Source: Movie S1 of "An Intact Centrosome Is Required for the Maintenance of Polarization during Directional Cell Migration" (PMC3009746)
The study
The authors use a focused near-infrared femtosecond laser to irradiate the GFP-centrin-labelled centrosome of single migrating human osteosarcoma (U2OS) cells and of wound-edge PtK2 cells, and test what role the centrosome has in cell polarization and migration. Control cells receive the same laser dose at a random place in the cytoplasm.

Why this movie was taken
It is the time-lapse example of a centrosome-irradiated U2OS cell stably expressing GFP-centrin; Movie S2 is the cytoplasm-irradiated control. Cells are plated sparsely and stimulated with BMP-2 to migrate. The movie is phase contrast only, so the GFP is not seen. Single panel, one frame every 5 min for about 19 h; the printed clock runs from 0 to 1150 min. Scale not given. The paper links this movie to a kymograph in which the cell was followed for 30 min, then repositioned and irradiated; whether the movie's 0 min is before or after irradiation is not stated. No label marks the irradiated cell.

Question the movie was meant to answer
Does the shape or movement of a migrating cell change after its centrosome is irradiated, and if so, how and when?

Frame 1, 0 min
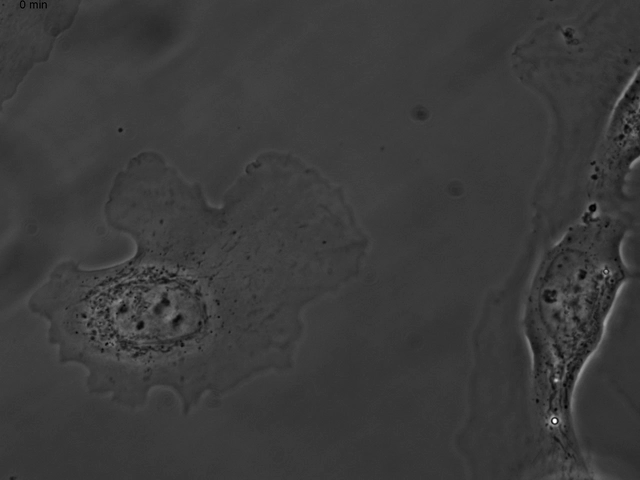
A migrating U2OS cell crawls by polymerizing actin at its front, gripping the substrate through adhesions, and using myosin II to pull its rear forward. Microtubules help keep this asymmetry by carrying membrane and signals outward and promoting adhesion turnover. Many of them are normally nucleated and anchored at the centrosome, usually beside the nucleus, though the Golgi can nucleate them too. Irradiating the centrosome asks whether an already polarized cell needs that organizer to keep its front, or whether actin and the remaining microtubules can sustain it.

The isolated cell, probably the target although nothing marks it, is well spread and asymmetric. Its nucleus and dense ring of perinuclear organelles lie at one end, while a broad, thin, organelle-poor lamella fans out from the other, suggesting a front pointing away from the nucleus. A second lobe beside the fan hints at competing protrusions. Smooth concave edges between the lobes and scallops along the flank probably reflect contractile tension between adhesion sites. The neighbouring cell is thicker and elongated, bordered by a thin sheet and close to another cell, so contacts could influence its behaviour. Phase contrast does not reveal the centrosome, and one frame cannot establish movement or whether irradiation has already happened.

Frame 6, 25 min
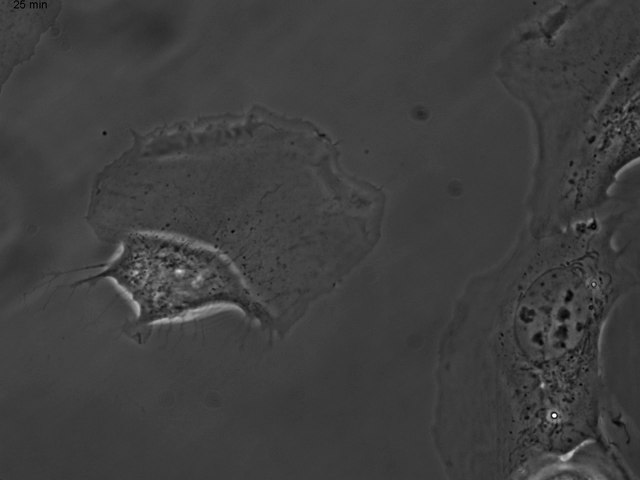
The isolated cell is sharpening its front-rear polarity and crawling. The notch between its two lobes fills while the front advances, making one broad lamella. The lobes therefore proved to be parts of a shared front, not lasting competitors. Arp2/3-driven actin assembly, probably under Rac, would explain this spreading, and the folds along the leading margin by 25 min look like ruffles, where protruding membrane lifts off and folds back.

The scalloped rear margin withdraws mainly in the first 10 min, then the lateral tail narrows and collapses, leaving thin retraction fibres at former attachment points. The cell body thickens into a bright-edged mound. Relative to debris on the substrate, the nucleus moves forward by about a sixth of the cell's width, as expected if myosin II contraction peels rear adhesions and pulls the nucleus along.

The neighbour meanwhile flattens and widens its lamella. The field drifts only slightly and no repositioning is evident, so this may be pre-irradiation behaviour; the polarization cannot be credited to centrosome damage.

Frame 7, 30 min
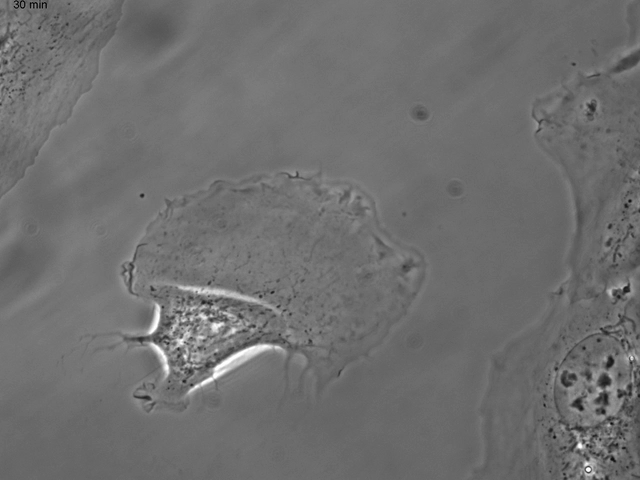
The cell keeps its broad front, while its rear continues to remodel. Everything in the field, including neighbours and substrate debris, shifts together by about a quarter of the cell's width, so the apparent jump is a stage move, not migration. The illumination nearly doubles in the same frame, so imaging was probably interrupted here. Both fit the paper's repositioning step at about 30 min, making irradiation around now likely, though no frame shows the laser hit.

Relative to that shift, the leading edge barely advances. Its ruffles move to new places, with fresh folds on the flank beside the cell body, so actin is still turning over. The concave rear margin pulls inward next to the lamella, leaving retraction fibres, as expected if myosin II tension is still peeling adhesions. At the opposite rear corner, the pointed foot widens into a small ruffled lobe, probably local Rac-driven protrusion where there had been retraction.

This could be an early loosening of polarity or ordinary fluctuation; five minutes with uncertain laser timing cannot tie it to the centrosome.

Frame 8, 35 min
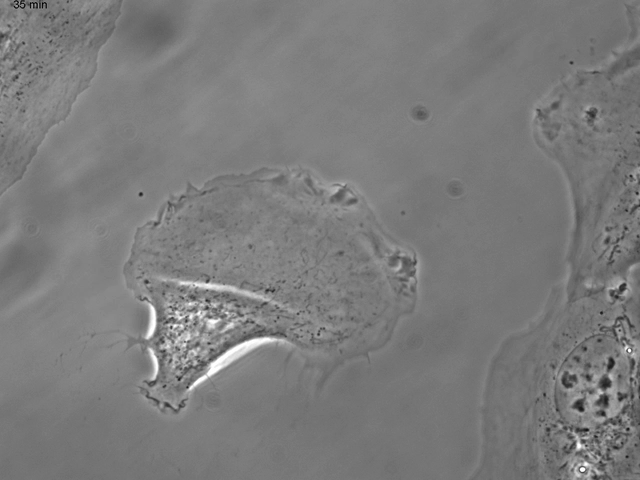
The cell keeps its broad lamella, but its rear is easing outward instead of simply retracting. The two concave arcs behind the cell body become shallower and shift outward, while the thin tail between them shrinks to a short stub with a few retraction fibres. The rear foot becomes a blunt lobe with a ruffled rim, extending the protrusion noted at 30 min. Local Rac-driven actin assembly, perhaps with reduced myosin II tension, could explain this.

At the front, the edge creeps outward on the side nearest the cell body, while the far tip folds into thick ruffles and draws back slightly, so actin activity shifts along the margin with little net gain. Granules and thread-like organelles now reach farther from the cell body into the lamella base, suggesting that microtubule tracks still work, though a small focus change may sharpen them.

Polarity therefore persists, with signs of loosening at the rear. Whether centrosome damage contributes remains open, as the same fluctuation occurs in intact cells.

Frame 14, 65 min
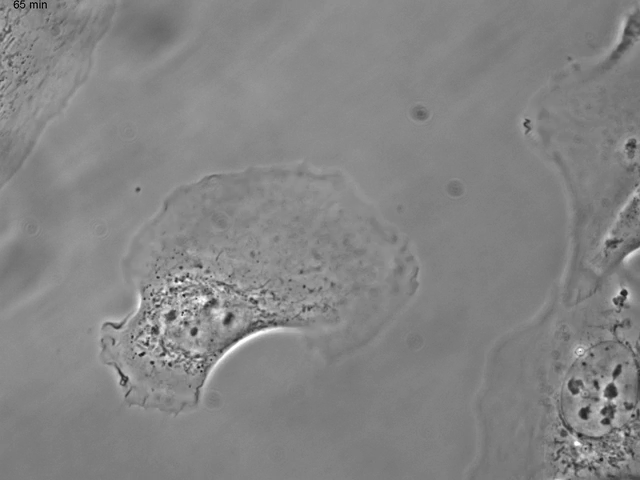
The cell is losing its single front-rear axis: its former rear has become a second lamella opposite the first. The tail stub is gone by 40 min, so the two small arcs beside it merge into one, while the longer concave edge on the other side of the cell body persists. The rear foot narrows briefly at 40 min, then spreads into a thin, ruffled lobe by 45 min and persists to 65 min, so the loosening noted earlier was more than a brief fluctuation. It also widens toward the original lamella, and the notch between them on the former tail side is nearly closed by 65 min. Local Rac-driven actin assembly is probably outcompeting Rho-myosin contraction there.

The original lamella stays broad but barely advances, and its thick ruffles subside. Between the two lamellae, the cell body flattens: its steep bright border disappears by 50 min, the nucleus and its nucleoli become visible, and organelles spread outward. Lower cortical tension, or two fronts pulling in opposition, would explain this. The one remaining smooth arc shows that some contractility persists.

The timing fits a weakened microtubule-based polarity after irradiation, but spontaneous repolarization or general laser stress could look similar.

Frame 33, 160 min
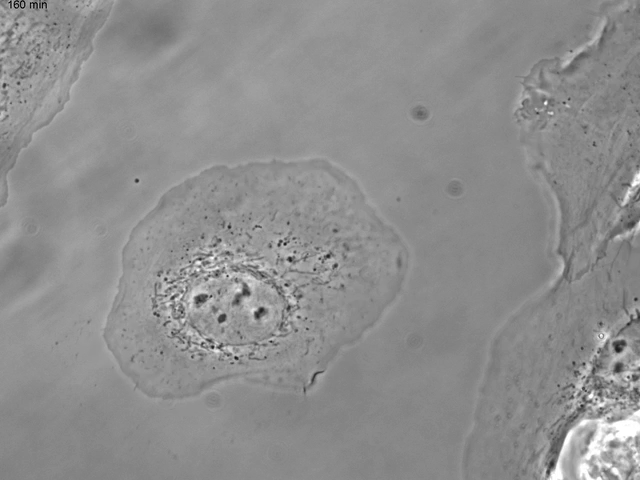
The cell has lost its front-rear axis and become a flat, broad oval with lamella around its whole edge; its length-to-width ratio falls from about 1.5 at 65 min to 1.3 at 160 min. The corner of the original lamella extends a lobe toward the former rear by 80 min, and the concave margin between the two lamellae fills mostly by 110 min. A shallow arc fluctuates there until the margin is nearly straight at 160 min. The opposing lamellae were therefore a stage toward a continuous margin, not lasting competitors.

The original front makes no net advance, and ruffling dwindles to a small fold, so protrusion and retraction are probably balanced. The nucleus shifts by about a third of its length toward the disc's centre without obvious rotation, while thread-like organelles, probably mitochondria, encircle it. More symmetric actomyosin pulling could centre it, with remaining microtubules still distributing organelles.

Losing polarity while spreading persists fits centrosome damage disrupting directional bias rather than actin assembly. Without the control, a spontaneous pause or laser stress remains possible.

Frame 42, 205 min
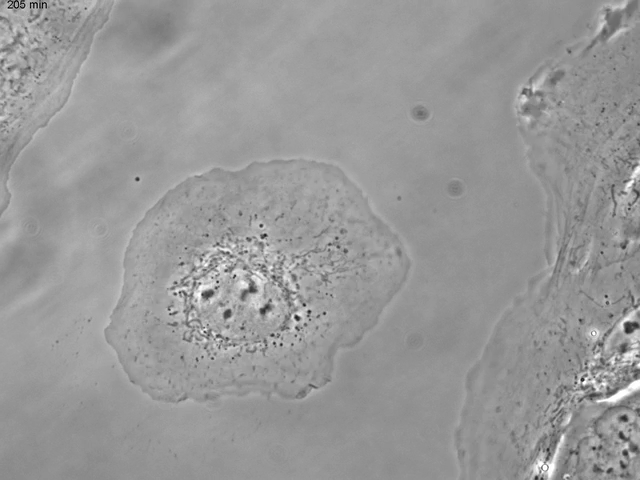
The isolated cell holds its unpolarized state: it stays a broad disc, keeps remodelling its edge and goes nowhere. The lower margin, once the concave rear, folds into small ruffles by 170-180 min, then spreads flat by 190 min, while a notch deepens beside it by 205 min. Protrusion and retraction probably alternate locally, with actin active but no sector able to dominate. The nucleus moves by under a tenth of its length and does not rotate, consistent with balanced pulling.

Thread-like organelles still encircle the nucleus, and a strand array reaches toward the blunt corner opposite, so some microtubule tracks probably remain. Their apparent scattering and regathering partly reflects focus.

The neighbours stay active: one folds its edge into a thick ruffle at 170 min and flattens it by 180 min, leaving fibre-like bundles, while the other's lamella creeps forward. Behind that cell, a rounded, bright cell flattens between about 170 and 200 min, exposing a coarse, irregular nucleus; this may be respreading after mitosis, though no division is seen. The stall is therefore probably not a failure of the medium, though these crowded cells are poor controls. About 45 more minutes without polarity makes a brief pause less likely.

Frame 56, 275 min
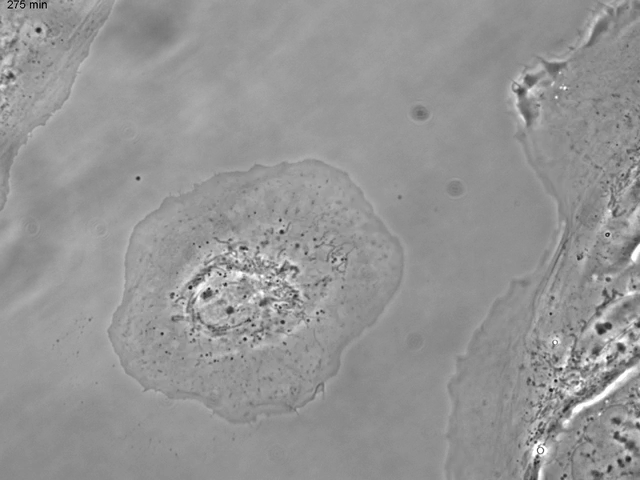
The cell stays unpolarized, spreading slowly without crawling. The notch in its former rear mostly fills by 230 min, and the neighbouring margin creeps outward by less than a tenth of the cell's width over the interval, with small folds and spikes coming and going. The opposite edge holds its place and the blunt corner rounds off slightly at the end, so this local gain is not followed by retraction elsewhere. Actin assembly therefore still works, but probably no sector recruits enough myosin II contraction on the far side to become a stable front-rear pair.

The nucleus stays nearly in place, still ringed by thread-like organelles. The strand array toward the blunt corner remains biased to that side, reaching out in a point near 250 min; some microtubule organization probably persists without driving movement there, though focus changes affect its sharpness.

A neighbour's lamella also gains a little ground and builds cable-like bundles, probably stress fibres, so the culture still supports protrusion. Lasting depolarization fits centrosome loss, but laser stress remains possible.

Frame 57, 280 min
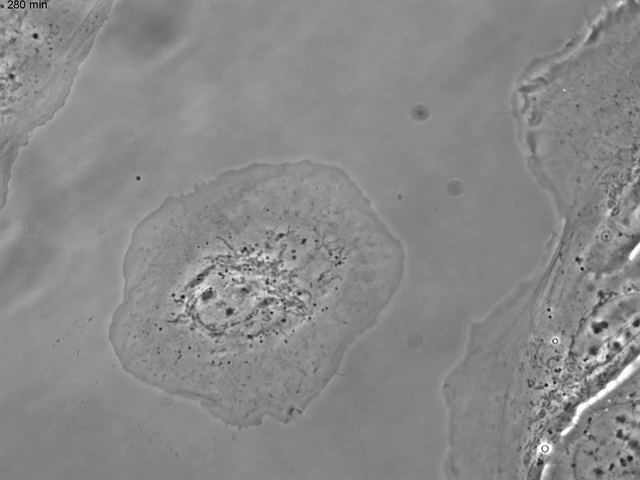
The isolated cell remains an unpolarized disc, with actin remodelling its edge but driving no travel. Along the former rear, the long fold and neighbouring spike seen at 275 min give way to a small blunt lobe, a shallow notch and a compact fold, while the rest of the outline and the nucleus stay almost in place. Protrusion and folding probably alternate locally without coupling to contraction across the cell. Thread-like organelles still encircle the nucleus and reach toward the blunt corner.

The neighbouring cells are more active. One flattens its thick ruffles into a thin rim within five minutes. The other's lamella pushes out a shoulder by roughly a tenth of the isolated cell's width or less, while the edge just beside it slips back slightly, so its actin activity is patchy too. Local fluctuation is therefore not itself a sign of centrosome damage; the isolated cell's lasting lack of a dominant front is the more telling feature.

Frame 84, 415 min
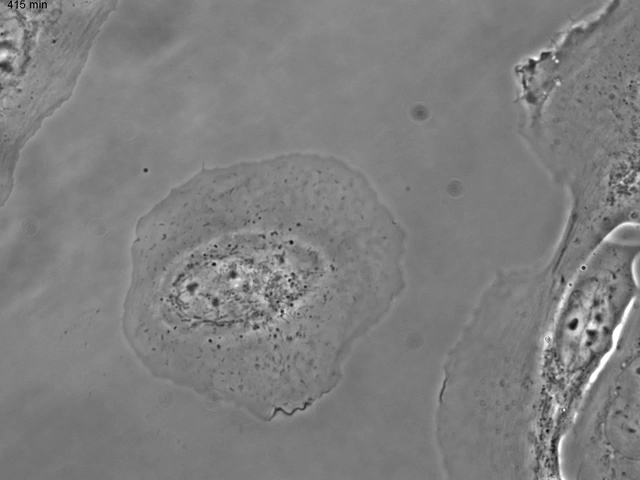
The isolated cell remains unpolarized, but its interior is reorganizing: organelles gather toward the nucleus while the thin lamella still surrounds them. The strand array reaching toward the blunt corner shortens after 300 min, leaving a compact oval by 350 min; a bright rim around it at 390-415 min suggests a thicker centre, though focus may accentuate this. Reduced outward transport on microtubules or inward actomyosin flow could explain it. The array's earlier bias therefore did not establish a front.

After allowing for slight stage drift, the nucleus moves by less than a tenth of the cell's width away from that corner. The side margins draw in slightly, so slow spreading has stopped. Ruffles rise and flatten along the former rear, with a sharp fold at 415 min, showing that actin remains active without driving travel.

The adjacent neighbour's nucleus shifts toward its broad, slightly advancing lamella as its cell body narrows and thickens. That cell can still couple front and body, strengthening the contrast, but contacts limit it as a control.

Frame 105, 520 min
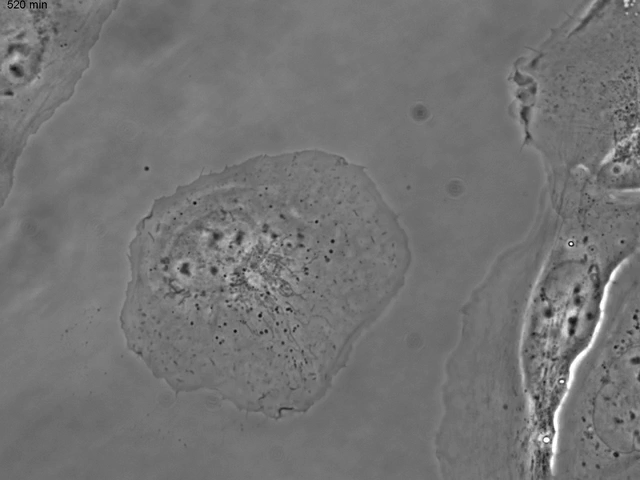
The isolated cell remains an unpolarized disc, but its interior reorganizes: the nucleus turns while organelles spread outward again, so the earlier gathering was reversible. The compact perinuclear oval loosens from about 450 min. Its bright rim is lost first toward the former rear, while an arc on the opposite side stays sharp until about 500 min and is faint by 520 min, as the centre flattens. By then, thread-like organelles, probably mitochondria, fan from a focus beside the nucleus, mainly toward the former rear. Microtubule tracks probably persist, perhaps organized by the Golgi or a residual centrosome; phase contrast cannot distinguish these, and focus may sharpen the threads.

The nucleus shifts by about a tenth of the cell's width away from the focus and rotates by roughly 30°, as its set of nucleoli turns together. In other isolated, round-spread epithelial cells, actomyosin turns the nucleus (PMC12387757); motors pulling on the remaining microtubules could also do so here. The fold along the former rear flattens by 450 min and small folds return, while the margins make no lasting advance. Internal force and organelle transport are therefore not enough to restore a front here.

The adjacent neighbour's cell body broadens and moves into its lamella, whose shoulder retracts while the rest of its edge holds. Body movement there does not currently mean frontal advance, weakening the contrast with the isolated cell.

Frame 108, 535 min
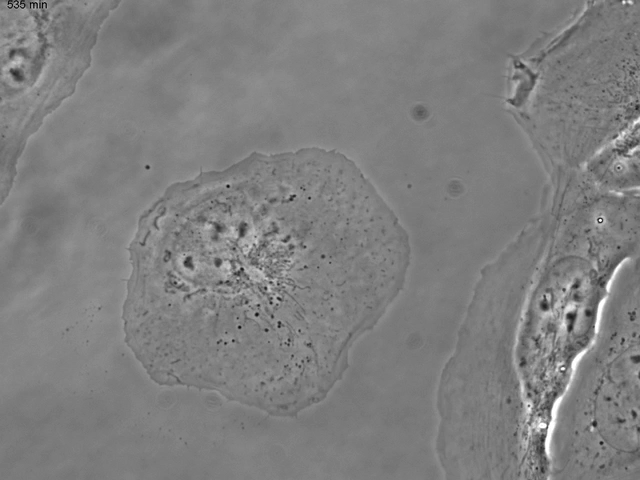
The isolated cell stays unpolarized, and its actin activity moves around the margin without settling into a front. A long fold runs along the former rear at 525 min and flattens by 530 min, leaving a shallow concavity. Small folds then appear at several separate places, and by 535 min a pair of thick, curved ruffles lies just inside the margin beside the nucleus. Each burst lasts only one or two frames and brings no lasting advance, so Rac-Arp2/3 activity probably ignites locally and fades before contraction elsewhere can couple to it.

The nucleus stays in place. The thread-like organelles still radiate from the focus beside it, so that organization persists; their slightly denser cluster near the focus could be partly a focus effect.

The adjacent neighbour's lamella holds its edge. Its nuclear outline becomes clearer, but that may reflect focus rather than flattening. Another neighbour's ragged ruffle contracts into a compact fold, so transient ruffling is not unique to the isolated cell.

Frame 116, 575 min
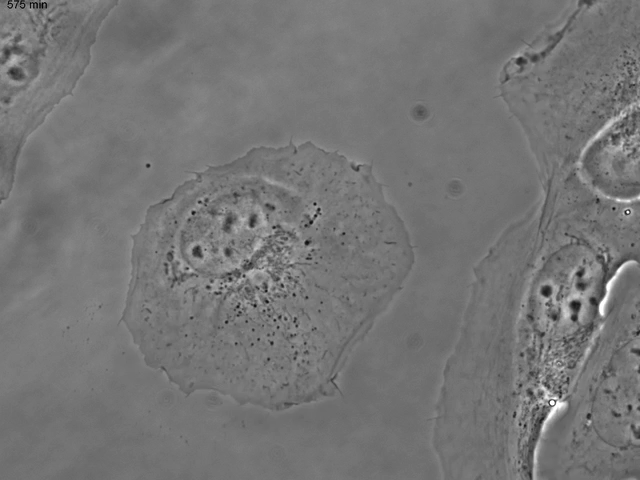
The isolated cell stays unpolarized while its organelles draw in again. The paired ruffles beside the nucleus fade by 550 min. The shallow concavity along the former rear fills to a nearly straight, folded edge by 575 min, and short spikes dot much of the margin. Actin therefore keeps remodelling separate places without choosing a front. The threads that fanned from the focus beside the nucleus become a more compact tuft, with dark granules scattered around its outer side. The nucleus moves by about a twentieth of the cell's width, and a bright arc beside it from 570 min suggests a thicker centre. Changing dynein-kinesin balance or inward actomyosin flow could cause this, though focus sharpens the nucleus.

The adjacent neighbour's nucleus slides along its long axis while the shoulder of its lamella recovers slightly. Part of its steep border with the next cell flattens, probably because cell thickness or contact changes there. Another neighbour's pointed body rounds into a bright-edged mound, perhaps through higher cortical tension. Their active remodelling again argues against a general failure of the culture.

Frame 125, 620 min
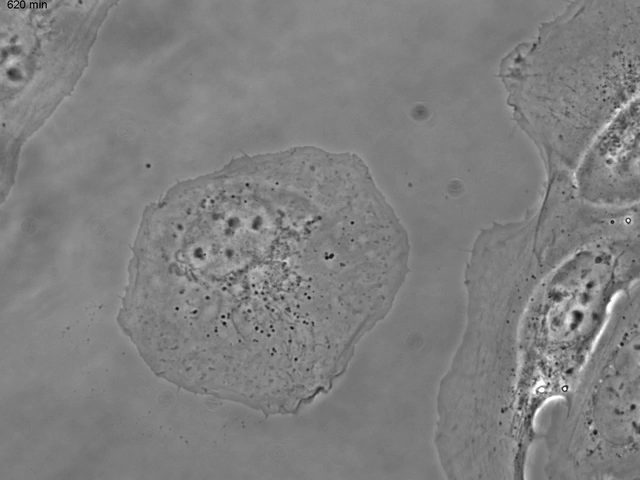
The isolated cell still has no front after another 45 min: it remodels its edge and interior but stays put. Most of the spikes along the margin nearest the nucleus smooth away, and the small indentations along the former rear fill. A fold there lengthens, flattens and reappears as a short, thick ruffle by 620 min. The outline changes by only a few percent of the cell's width, so local actin assembly probably remains balanced by retraction. The nucleus barely moves, while the bright arc beside it fades by about 590 min and the compact tuft loosens. The gathering at 575 min was therefore another reversible swing, perhaps from a lower, flatter centre and changing microtubule transport, with focus contributing.

The adjacent neighbour extends the shoulder of its lamella toward the isolated cell as its cell body thickens, gaining a bright border by 600 min. Its nucleoli become more irregular, but that alone does not indicate mitosis. Another neighbour opens its compact ruffle into a thin, ragged lamella, so protrusion remains possible in this culture.

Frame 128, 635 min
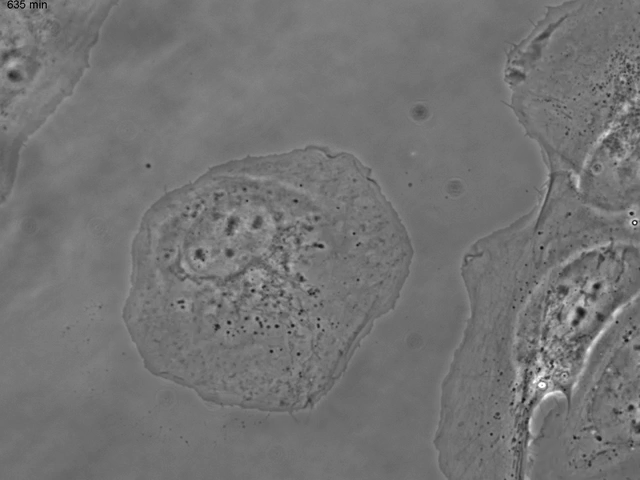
The isolated cell stays unpolarized, with brief actin activity moving to another part of its margin. The thick ruffle along the former rear lies just inside the edge as a long fold at 625 min and is gone by 630 min, probably because the lifted membrane was carried inward and flattened. Small folds then appear on the side facing the neighbours, which gains slightly while the opposite margin draws in by about 2% of the cell's width. With the nucleus still in place, that is too little to call a new front. The thread-like organelles still fan from beside the nucleus at 630 min; their blurring by 635 min may be focus.

The adjacent neighbour's shoulder extends a little and folds back at its tip, while its steep border with the next cell thins, suggesting local flattening. Another neighbour's ragged lamella crumples into thick ruffles, leaving fine spikes, so its recent opening was also temporary. Short-lived ruffling therefore remains common to these cells.

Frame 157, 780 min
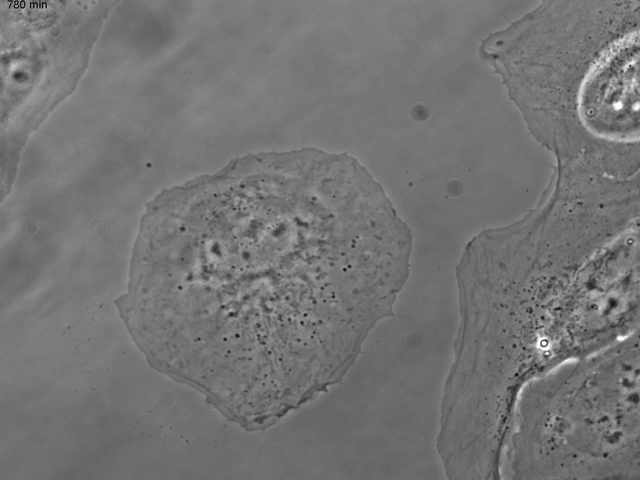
The isolated cell is drawing its former rear out into a blunt point, its clearest directional change in hours, but it still does not crawl. That margin narrows by about 710 min, carries a folded tip at 730 min and ends in a ruffled point at 780 min, gaining only about 4% of the cell's width while the opposite edge stays put. Local actin assembly probably persists there, without enough contraction behind it to pull the cell along. The nucleus drifts by about 7% of the cell's width toward the neighbours' side, mostly before 730 min, rather than toward the point, and turns back by about 10°. Thread-like organelles now stream from beside the nucleus toward the new point, so microtubule tracks might be favouring that sector, though similar alignment earlier led nowhere.

The adjacent neighbour's nucleus slides away from its lamella, whose edge holds, while the cell beyond it advances along their shared border. Another neighbour extends a pointed lamella as its body gathers into a bright-edged oval, probably thickening; with the lamella still spread, mitosis cannot be inferred.

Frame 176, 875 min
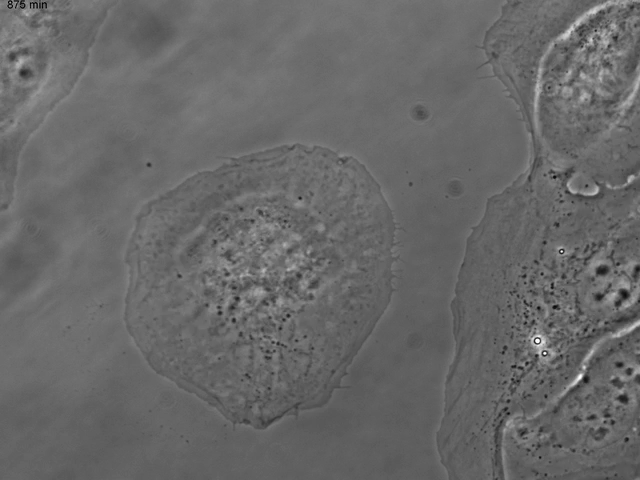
The isolated cell still does not turn its blunt point into a working front. The tip folds and flattens but gains nothing lasting, while the side facing the neighbours smooths by 830 min and draws in, leaving short spikes by 875 min that are probably retraction fibres. The small corner on the opposite flank flattens by 810 min, returns briefly at 850 min and is gone again by 875 min, so the cell narrows by several percent without moving toward the point. Contraction therefore still works, but acts on the flanks rather than being coupled to protrusion at the tip.

The nucleus shifts about a twentieth of the cell's width toward the point by 860 min and continues to turn back, by about another 10°. A bright arc then borders its far side as organelles gather into a mound, suggesting a thicker centre, though focus hides the nucleus at 875 min. Threads still stream toward the point, so alignment alone again yields no travel.

A neighbour's thick body meanwhile slides into its lamella, and a bleb-like bulge forms at its border with the adjacent cell, whose lamella fills the cleft between them. Translocation remains possible in this culture.

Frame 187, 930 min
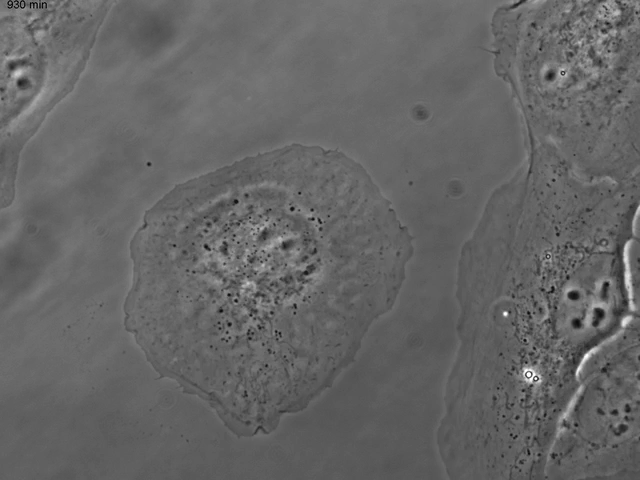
The isolated cell reverses part of its earlier narrowing: the side facing the neighbours stops withdrawing and protrudes, so two sectors are active and neither becomes a working front. That side pushes out a low corner from about 910 min, gaining roughly 6% of the cell's width by 930 min. The old point ruffles at 920 min and becomes a small notched nub with concave shoulders, gaining only 2-3%. Actin assembly probably competes between these sites while contraction pulls in the flanks beside the nub. The organelle mound is most compact around 895-900 min, then loosens while the nucleus stays nearly in place; a focus shift at 900 min exaggerates its contrast.

The adjacent neighbour's nucleus slides toward its lamella by about a tenth of the isolated cell's width, although the lamella's edge does not advance, and the cell next to it gives up ground along their shared border. The thick neighbour flattens, losing its steep bright border, and the bleb-like bulge subsides. Its rounding was therefore reversible, not entry into mitosis.

